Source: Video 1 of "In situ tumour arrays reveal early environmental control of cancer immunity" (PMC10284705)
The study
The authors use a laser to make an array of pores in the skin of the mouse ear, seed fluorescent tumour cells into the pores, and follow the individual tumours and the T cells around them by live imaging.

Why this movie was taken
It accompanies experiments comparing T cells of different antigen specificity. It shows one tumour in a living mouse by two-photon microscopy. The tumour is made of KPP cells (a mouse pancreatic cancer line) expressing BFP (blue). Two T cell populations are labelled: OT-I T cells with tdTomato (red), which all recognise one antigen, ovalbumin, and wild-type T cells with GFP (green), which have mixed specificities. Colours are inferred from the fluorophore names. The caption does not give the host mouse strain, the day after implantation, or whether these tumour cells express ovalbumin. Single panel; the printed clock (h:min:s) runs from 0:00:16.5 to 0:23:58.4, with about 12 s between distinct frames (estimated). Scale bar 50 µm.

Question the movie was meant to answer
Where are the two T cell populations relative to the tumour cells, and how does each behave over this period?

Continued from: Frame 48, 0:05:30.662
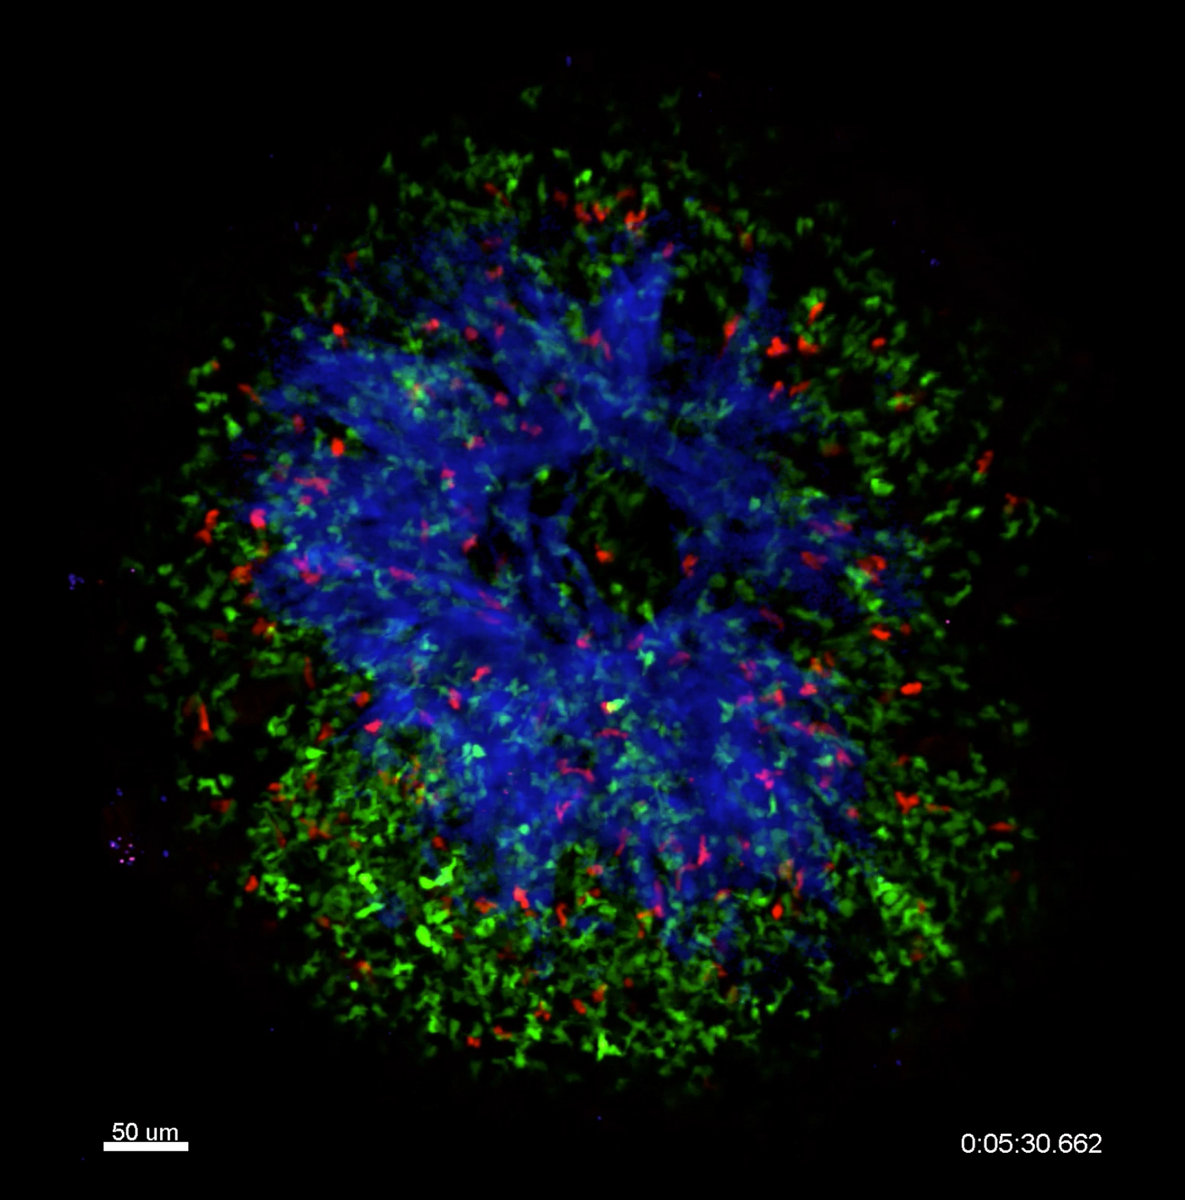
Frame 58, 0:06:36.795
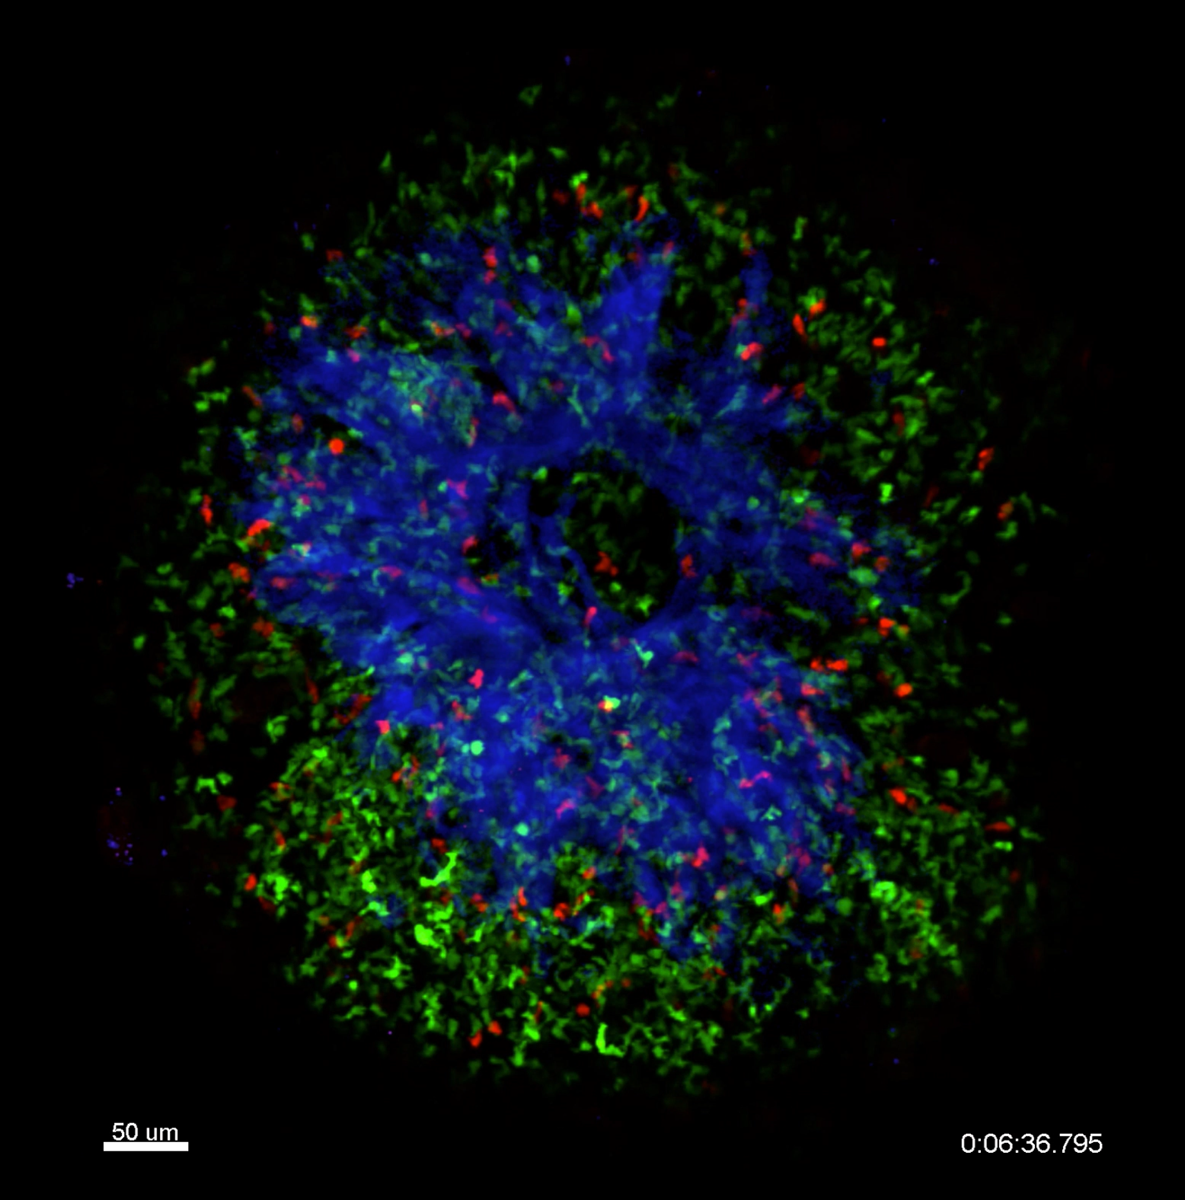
Within the tumour, OT-I cells stay mobile while a few hold position, and one mixed contact has now lasted more than five minutes. In the lower lobe, the OT-I cell and its wild-type partner remain together as a tight unit, although most nearby cells have rearranged. This fits a stable contact or shared anchorage, but it does not show antigen recognition.

At the lower edge of the gap, an elongated OT-I cell with a bulbous end appears; it probably crawled about 15 µm along the tumour margin. The OT-I cell inside the gap moves only about 6 µm but becomes branched, as if probing several directions. The rim cell and a rounded OT-I cell in a KPP-poor cleft of the side lobe stay put.

Beyond the gap, the OT-I group near the tumour edge loosens again, with one cell probably reaching the KPP margin. The gap's lower rim now looks more continuous, while a long OT-I cell in the outer cuff dims; a small depth shift could explain both.

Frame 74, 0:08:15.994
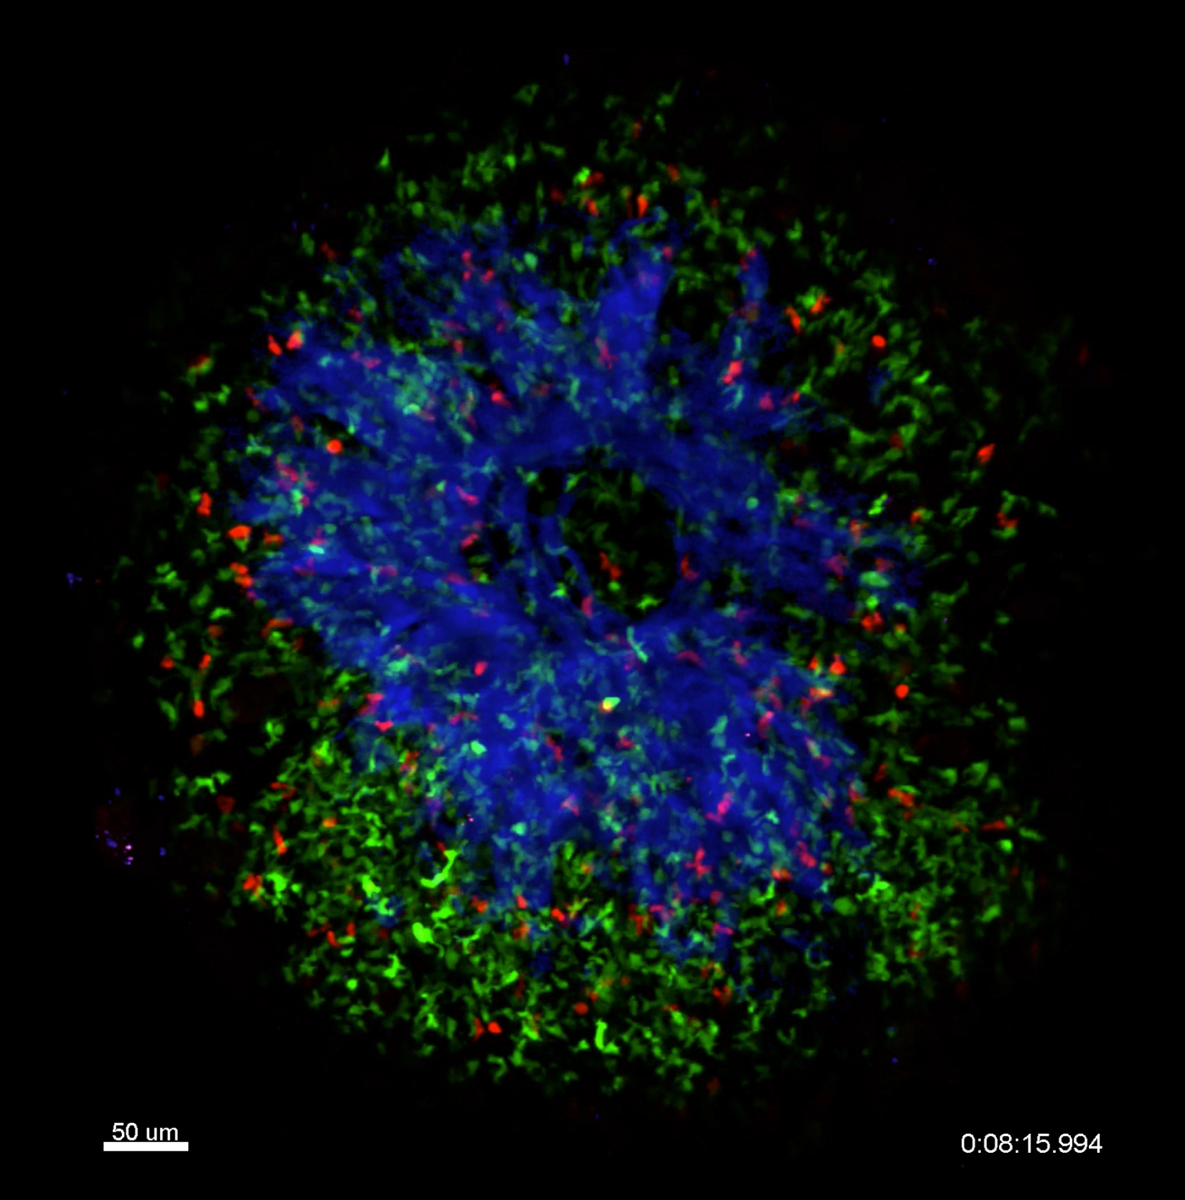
Some OT-I cells hold position without clear contact with tumour cells, so a pause need not mean recognition of a KPP target. A round OT-I cell sits almost unmoved in the outer cuff beyond the gap, well clear of the BFP signal. The round one in the side lobe lies in a KPP-poor cleft. Adhesion, matrix confinement or contact with unlabelled host cells could hold both, and so could inactivity.

At the margin of that side lobe, other OT-I cells travel. One bright OT-I body gives way to two, one about 15 µm farther out and one nearer the tumour, probably touching cells that separated rather than a division. Farther out, a dim, elongated OT-I cell is replaced by a bright one with a rounded end, which may have risen in depth.

Below the gap, a compact wild-type cell seems to stretch along the KPP rim, while the branched OT-I cell inside draws in its arms with little displacement. The mixed pair persists beyond six minutes, and the tumour outline holds.

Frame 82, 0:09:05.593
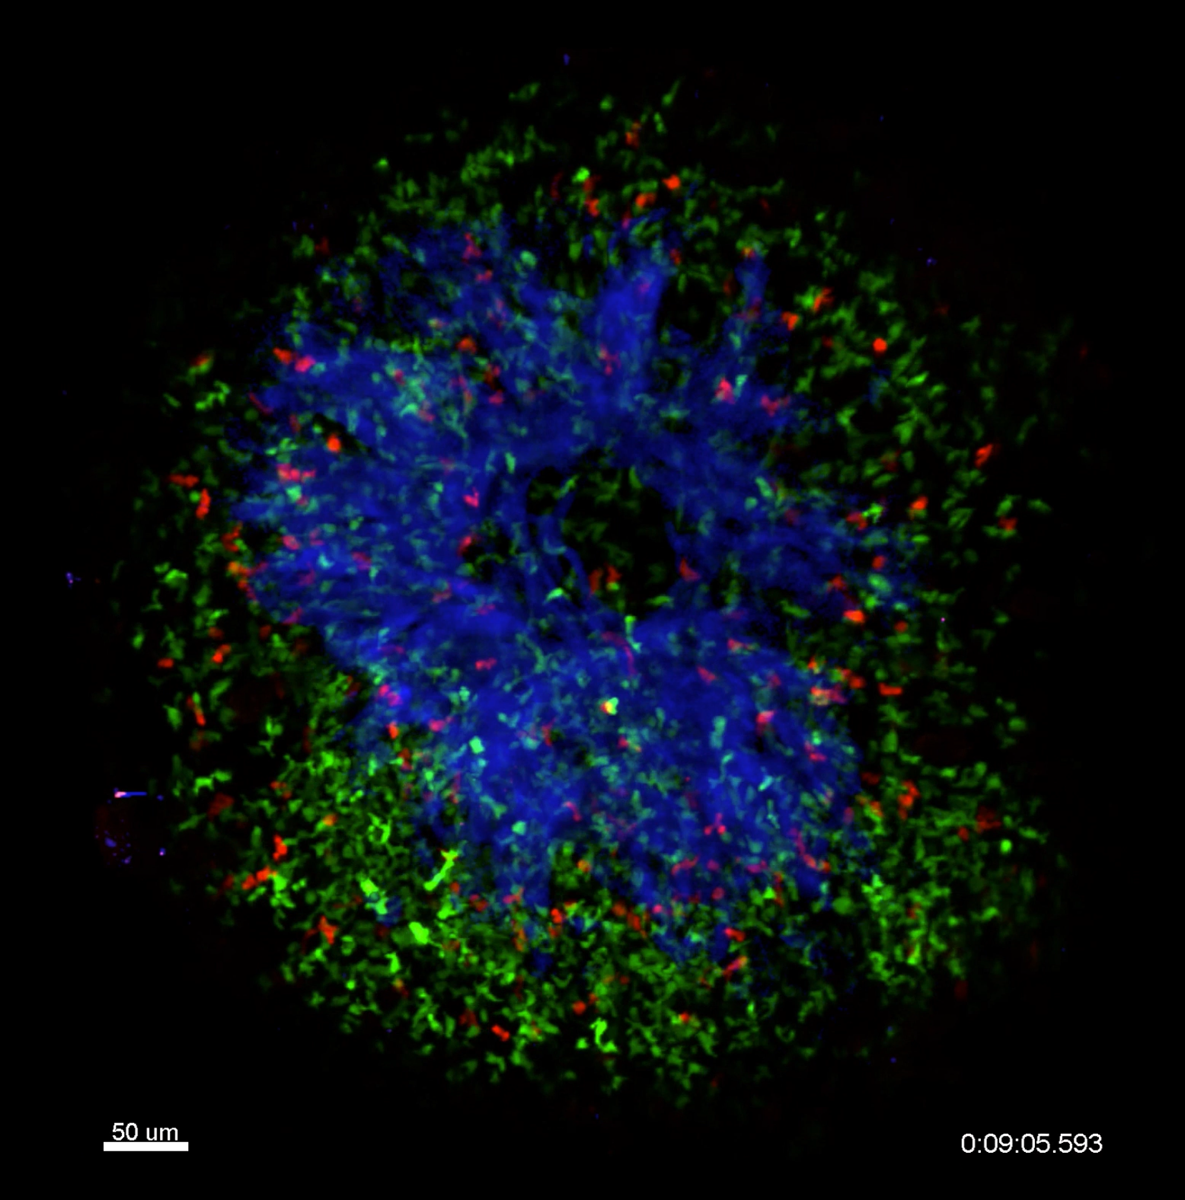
OT-I cells are exchanging sites between tumour margin and interior. Along the side lobe, two neighbouring OT-I cells at its outer edge both appear to shift about 8–15 µm further onto the KPP tissue. Other OT-I cells leave or dim along the same margin, so this is not evidence of directed recruitment.

Two OT-I cells now lie inside the gap where one was prominent. The second is probably the elongated cell from the rim, which would have crawled about 16 µm, though a split of the branched cell's outline, a touching neighbour or a depth shift is also possible. Just below the gap, a thin OT-I streak now lies beside a wild-type cell that has become upright and compact.

A rounded OT-I cell in the lower outer cuff had held within about 1 µm for more than six minutes. It now gives way to a bar about 6 µm away, probably the same cell resuming movement, so even a long, rounded pause can be temporary. Another round cuff cell and the cleft cell stay put. The mixed pair has now persisted more than seven minutes, and the main KPP lobes hold.

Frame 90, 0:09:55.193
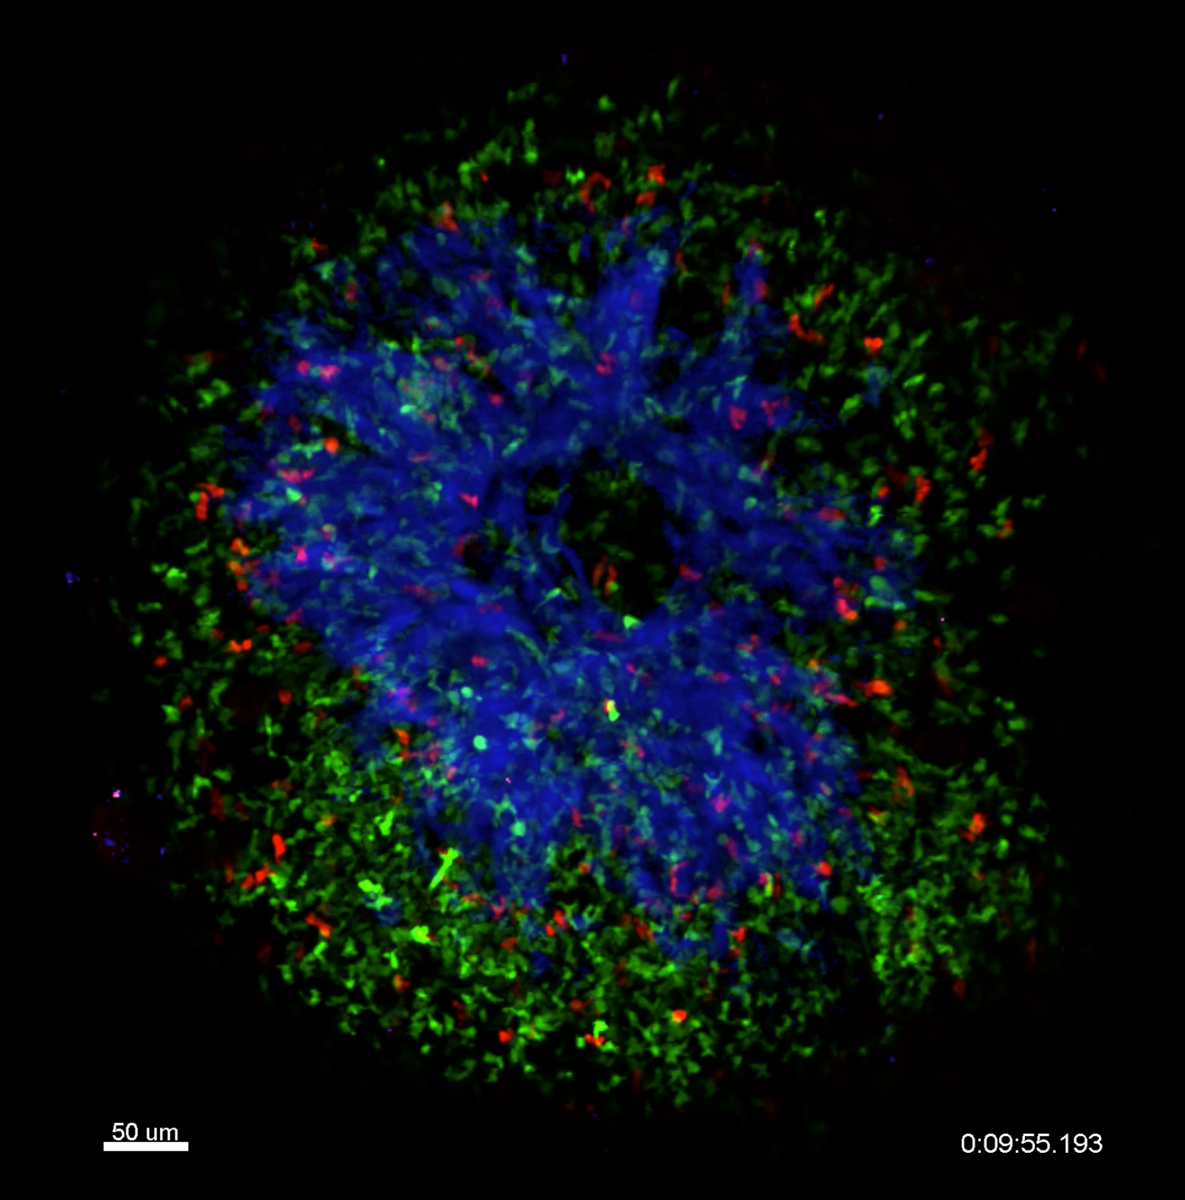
OT-I and wild-type T cells can stay together while one reshapes, as the mixed pair in the lower lobe shows. The OT-I cell holds its site while its wild-type partner moves from beside it to below it, still touching or closely overlapping after more than eight minutes. A maintained adhesion with a shifting contact face would explain this, as would shared confinement.

The two OT-I cells at the side lobe's outer edge again appear 12–14 µm farther inward, as if advancing together, though one could have stayed while its neighbour was replaced. Inside the gap, two OT-I cells lie side by side as slender bodies, favouring separate cells over one branching cell. The round OT-I cell in the outer cuff becomes lobed with little displacement, so it was stationary but not inert.

The rim and cleft OT-I cells hold. Small new gaps in the BFP signal within the lower lobe suggest a slight depth shift, so T cells lost there need not have left.

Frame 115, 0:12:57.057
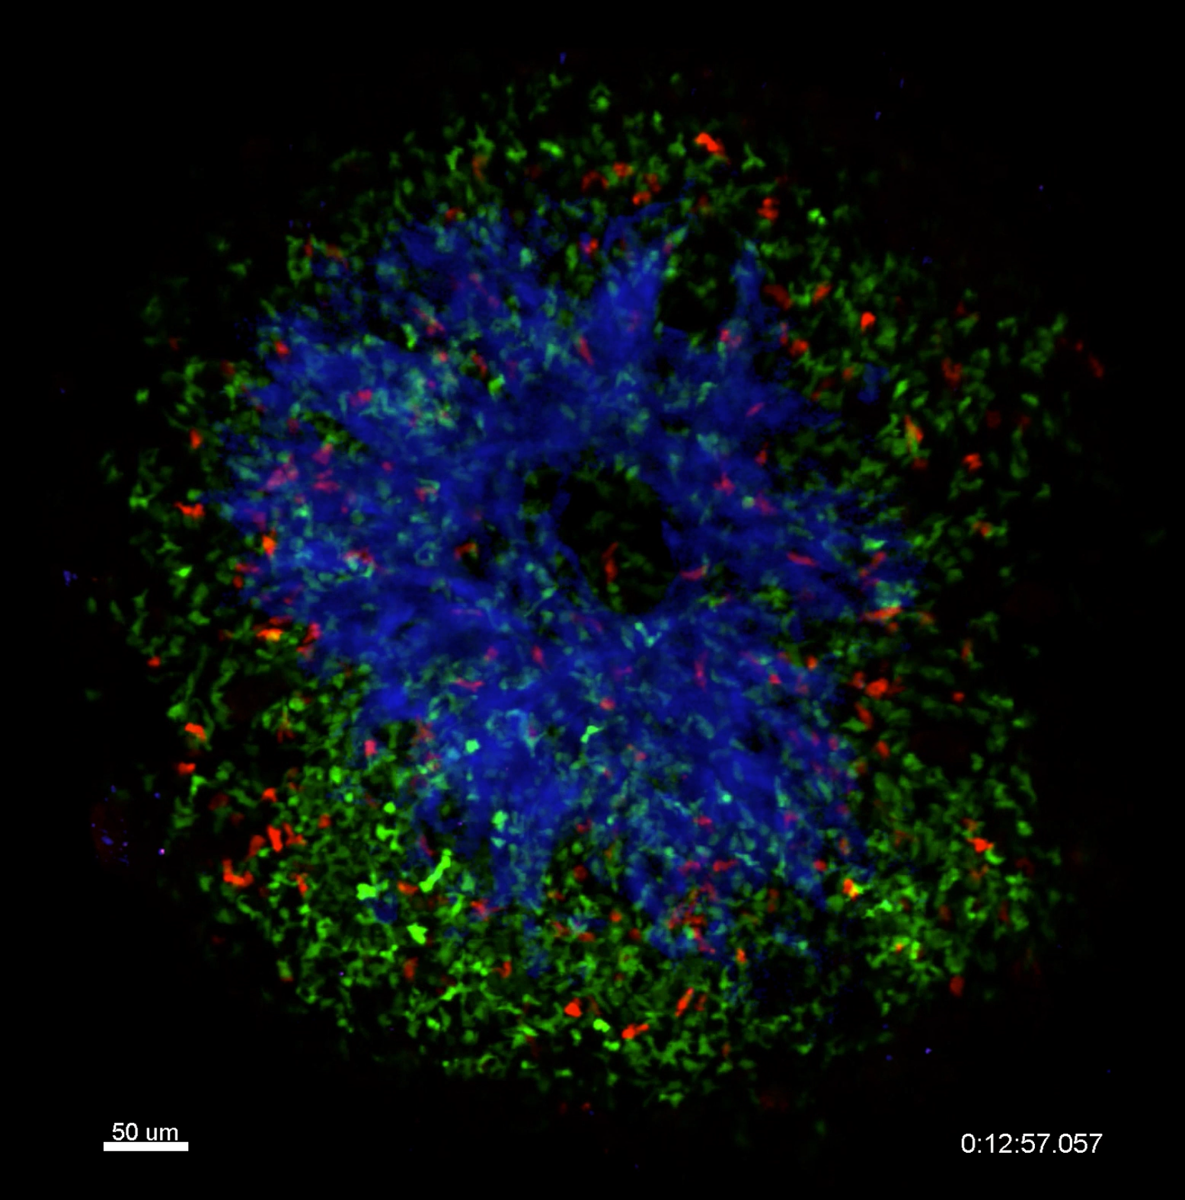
Long-held positions and contacts are ending, so these T cells were paused rather than permanently arrested. In the lower lobe, the wild-type member of the mixed pair first stretched away from its OT-I partner, still in touch at 10:44. By 11:50 it had turned sideways with a clear gap between them, and it now lies about 20 µm off while the OT-I cell has hardly moved. They parted after roughly nine to ten minutes; probably the adhesion was released, since permanent stacking or shared confinement would not predict this departure.

The round OT-I cell in the outer cuff beyond the gap, which had only become lobed, now sits about 14 µm away if it is the same cell. The cleft OT-I cell is no longer visible at its site, having crawled off or left the imaged depth.

Pausing also occurs among wild-type cells: three bright cells in the lower cuff stay nearly in place, one lengthening and bending. Nearby, OT-I cells regroup into a loose chain, and the rim cell holds. Meanwhile the wild-type cuff reaches about 5–25 µm farther out on most sides, and signal over the tumour is weaker than at the start, most of all in OT-I cells. The tissue has also crept a few micrometres, so a changing imaged depth is more likely than outward migration.

